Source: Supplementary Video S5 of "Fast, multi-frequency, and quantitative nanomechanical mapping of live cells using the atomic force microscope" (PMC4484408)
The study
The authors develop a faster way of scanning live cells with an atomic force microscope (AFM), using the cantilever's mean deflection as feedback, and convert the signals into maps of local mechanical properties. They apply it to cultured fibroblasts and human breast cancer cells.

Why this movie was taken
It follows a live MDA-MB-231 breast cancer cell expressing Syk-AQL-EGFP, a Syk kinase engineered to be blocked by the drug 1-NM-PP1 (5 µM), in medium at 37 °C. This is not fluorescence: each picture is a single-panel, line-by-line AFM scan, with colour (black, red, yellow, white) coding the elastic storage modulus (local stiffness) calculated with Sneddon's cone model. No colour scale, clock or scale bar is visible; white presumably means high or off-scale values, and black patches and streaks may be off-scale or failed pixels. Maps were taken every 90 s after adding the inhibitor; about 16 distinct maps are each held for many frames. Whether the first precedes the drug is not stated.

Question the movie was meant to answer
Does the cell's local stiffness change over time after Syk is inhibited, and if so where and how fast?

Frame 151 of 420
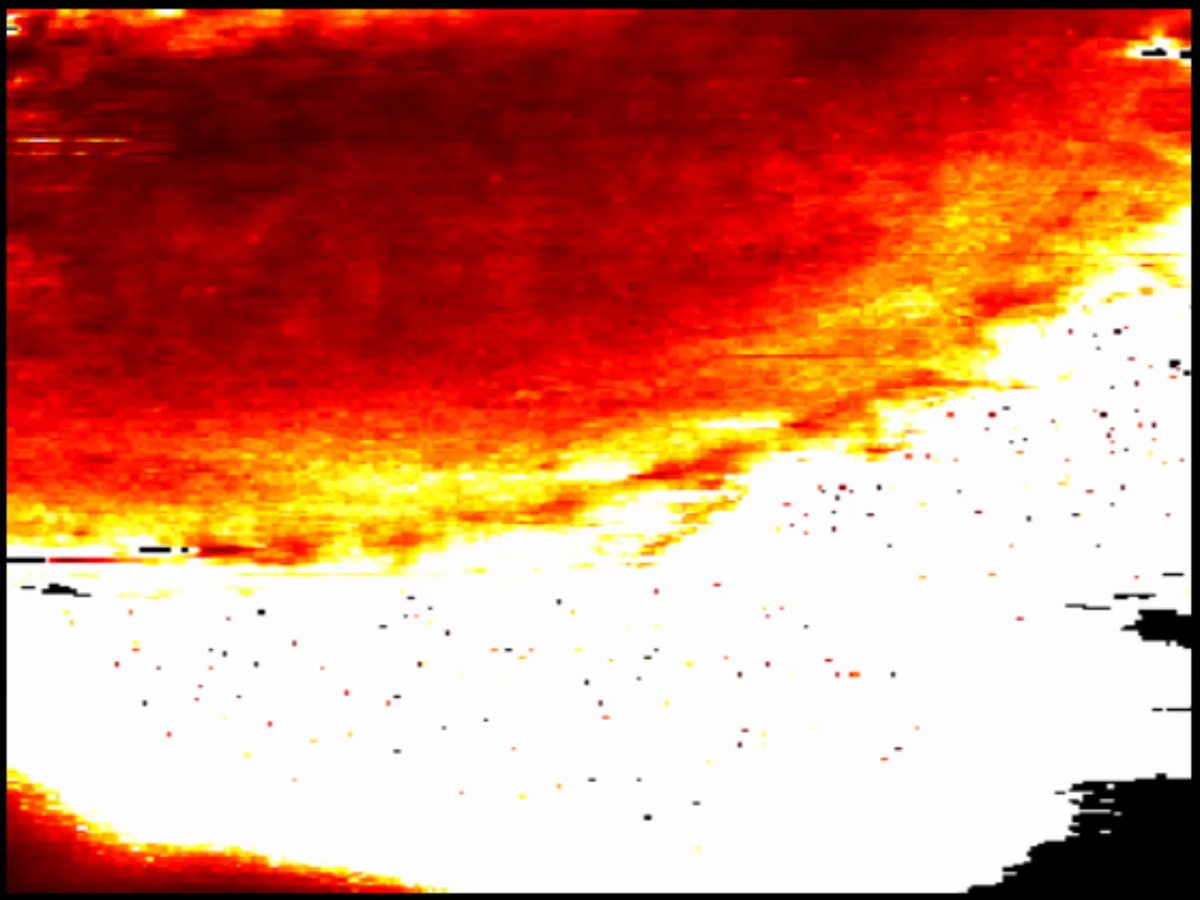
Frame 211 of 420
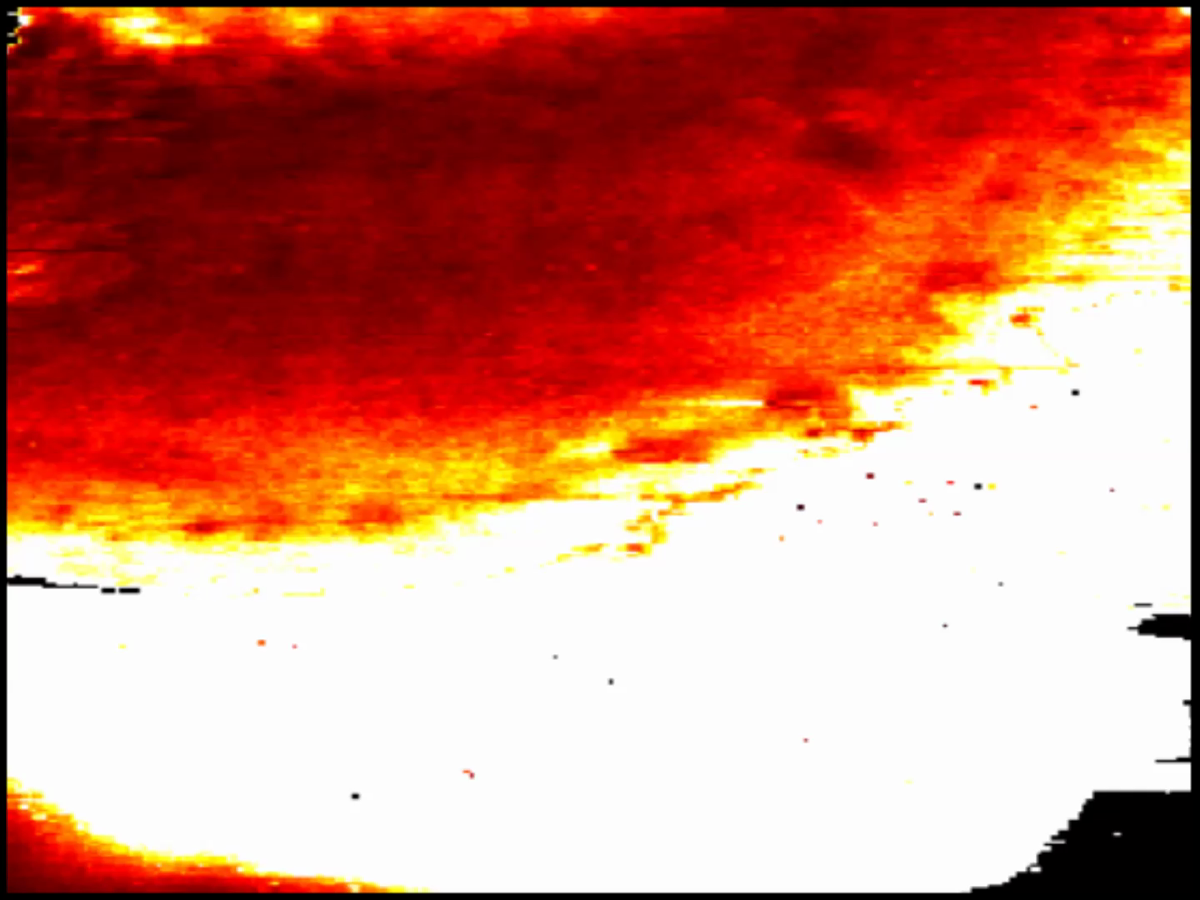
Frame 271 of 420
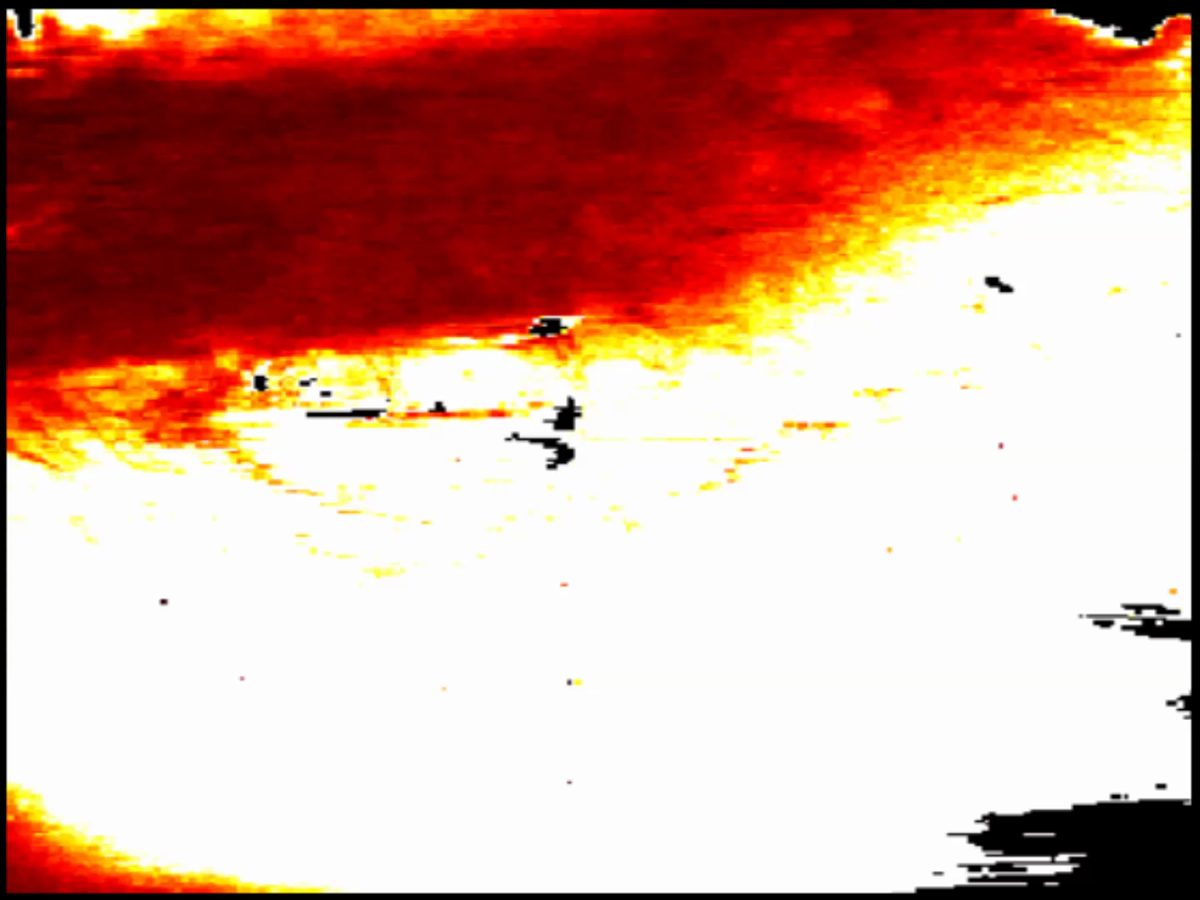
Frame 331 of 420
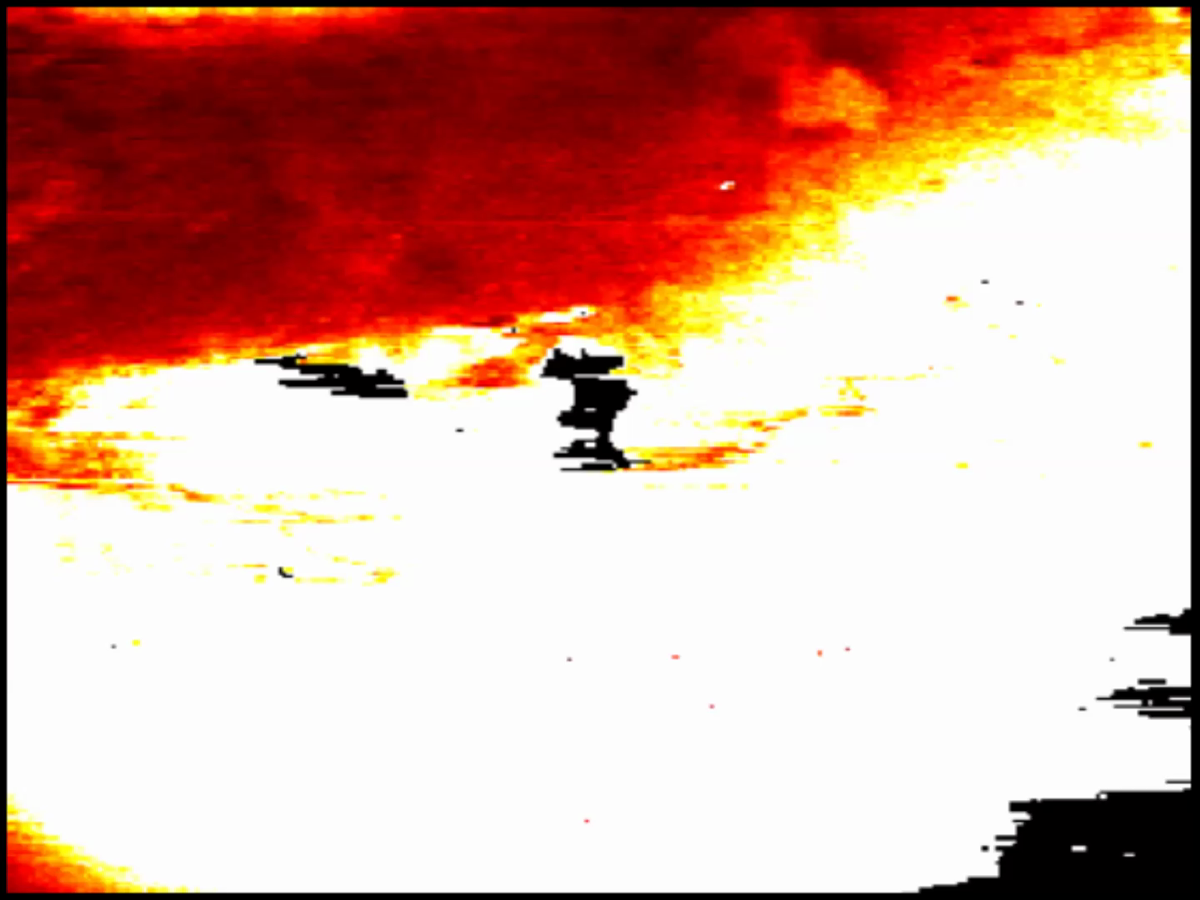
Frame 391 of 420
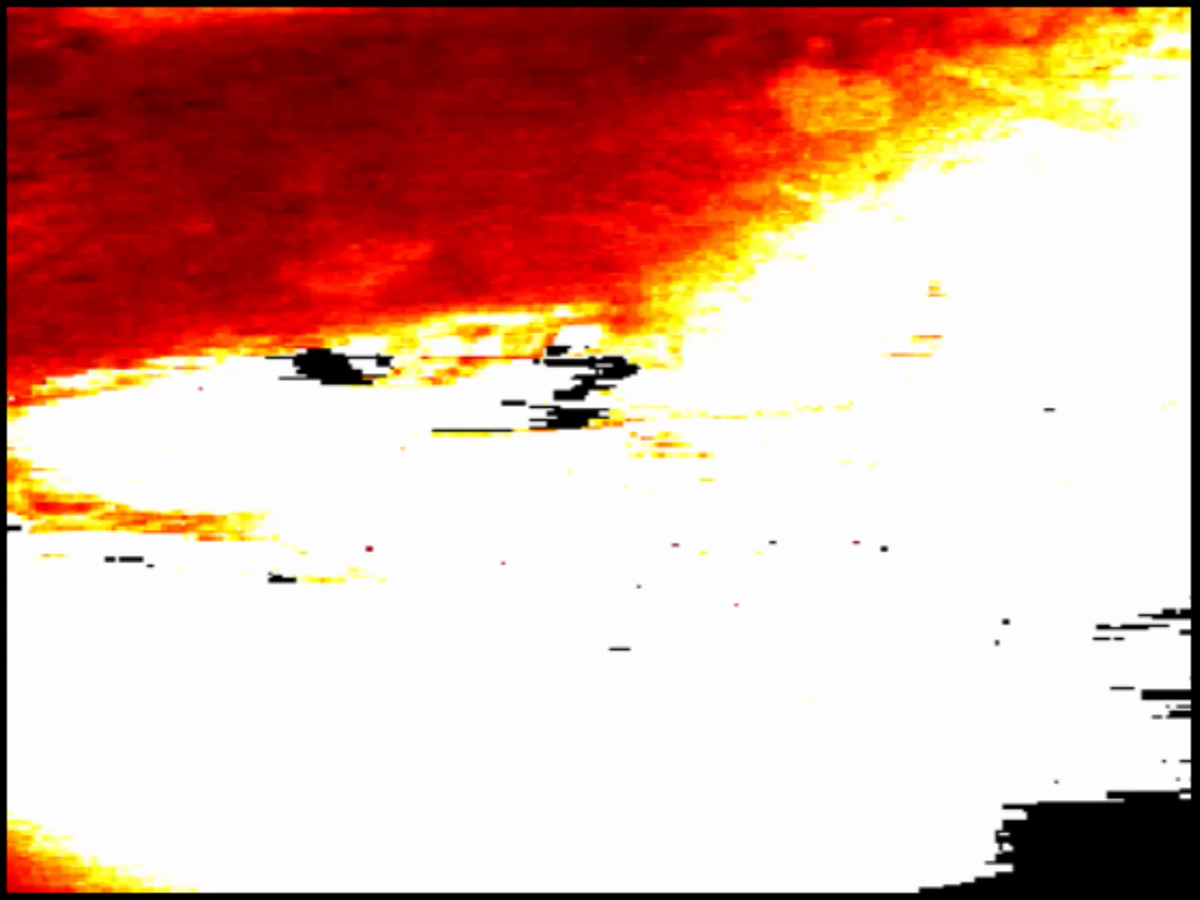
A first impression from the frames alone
A soft patch appears to invert into a stationary, well-bounded stiff patch. A soft patch lies in this part of the body at frames 190 and 211. At frame 246 a rounded stiff patch occupies nearly the same place, and it then becomes clearer and stays almost fixed to frame 391 while the surrounding off-scale boundary moves. A fixed, bounded object does not look like the spreading edge gradient. It could be actin condensation, an adhesion- or invadosome-like cluster held to the dish (MDA-MB-231 cells are known to form invadopodia), an organelle beneath a thinning cortex, or a thick fold that collapsed so the tip now feels the dish. Continuity between the soft and stiff patches is inferred from position only.

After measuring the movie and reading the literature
Mislabelled movie: patch is viscous loss, not stiffness
In the one cell filmed, a small bounded patch appears and widens as the drug-treated cell's edge pulls back, but this movie file shows viscous loss rather than stiffness, the bright patch was already present beside the soft spot, and the actual stiffness map shows no stiff patch there.

Two tests that the first reader's claim needs cannot be made here: height at the patch, and reliable alignment in the cell's own frame. One test came out against it: the true stiffness map shows no stiff patch. Everything below is one patch in one cell.

After Syk inhibition the thin margin pulled back, and a bounded patch became clear behind it. The patch is real in the pixels: the detector found it in 7 of 7 maps tested, and it is also low in oscillation amplitude in 7 of 7. Its apparent area grew about 3.5-fold.

It did not visibly invert. In both maps where the soft spot preceded the change, a bright spot already lay about 13 pixels away. In the next map the bright spot was in the same scan position and a separate soft spot remained. This holds in the scan frame only. Surface texture meanwhile shifted by about 8 to 16 pixels with weak matches, so an inversion of the same material is unlikely but not excluded.

The word 'stiff' comes from a file label. The supplement prints each movie's first picture with its colour bar; 3 of 3 property files carry the wrong caption number. This file is printed as viscous loss; storage is in file S4 and indentation in file S6. Files S4 and S6 are strongly inverse in 11 of 11 maps, as storage and indentation should be, while this file is not. Rebuilding the maps from the raw signals was not decisive alone.

In the true storage map, 0 of 7 maps show a positive patch beyond noise. That map is dim and noisy here. Its fixed-disc value even passes from above its flank to below it, so I claim no detectable stiffening, not constancy.

Seen: a bounded, widening patch of raised apparent loss. Untested: its cause. A cortical or buried body is my leading guess at 40%. A bump or feedback error is close behind, since mean deflection is both the feedback signal and high at the patch. A structure held to the dish is possible because the patch lags the moving texture. No drug-free control movie exists among those opened, so drug dependence is also untested.

The source paper, the only one I opened, describes edge retraction and actin bands but not this patch; Figure 6 shows another cell. Other papers were seen only as search openings. What remains useful is a caution: this movie file should not be read as stiffness.

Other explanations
Height, fold or feedback error: about 30%. For: A0 is the feedback signal and is raised at the patch. Test needed: topography, which I did not find for this cell. Pure dish contact is disfavoured because storage does not rise and indentation does not shrink (z 0.9 to 2.7 upward).

Adhesion or invadosome held to the dish: about 20%. For: it moves by about (-5,-12) px between maps 7 and 13 while the A0 streak steps sum to about (-18,-35). Against: it still drifts, and no ventral label exists. Test needed: paxillin or cortactin imaging.

True inversion of the same cell material: about 10%. Against: both spots coexist in maps 6-10. Not excluded in the cell frame, because registration is poor at the 7-to-8 step (r 0.45-0.65).

Real elastic stiffening: about 10% (a separate question from identity). Against: storage file z = 0.2, -0.5, -0.4, -0.6, -1.7, -2.1, -1.0 (0 of 7 maps positive beyond noise). Caveat: that file is near black and noisy here. Raw storage at a fixed disc goes from above its flank at maps 6-7 (0.192 v 0.124-0.129) to below it from map 8 (0.087 v 0.126), so 'unchanged' is not shown either.

Compression or repeated-frame artefact: under 2%; present in separately rendered channels and changing across maps.

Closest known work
PMC4484408 (source): the only paper opened. Same cell and movies; it reports edge retraction and transverse actin bands. Left over: the bounded loss patch and the file-label mismatch, neither described in the passages read.
Not opened, search openings only, so leads not tests: PMC7412258 (stiffness increase correlated with actin aggregation around internalised nanofibres in macrophages; different cell, cause and quantity); PMC8752865 (multi-harmonic AFM of subcellular structures in living cells); PMC7768945 (AFM with localisation microscopy of podosomes). No claim of literature novelty is made from these.

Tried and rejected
Rebuilding storage and loss from decoded A0, A1 and phase: not decisive alone. Cell-frame registration by A0 and A1 templates: unreliable at steps 5-6, 7-8 and 9-11. Map pairing by index: corrected by one after map 9. Earlier wording 'cell-borne' withdrawn because the patch lags the A0 texture. Classification 'new case of a known kind' withdrawn because no paper showing the known kind was opened. Not run, no calls left: independent height test (no height data found), reading the three lead papers.

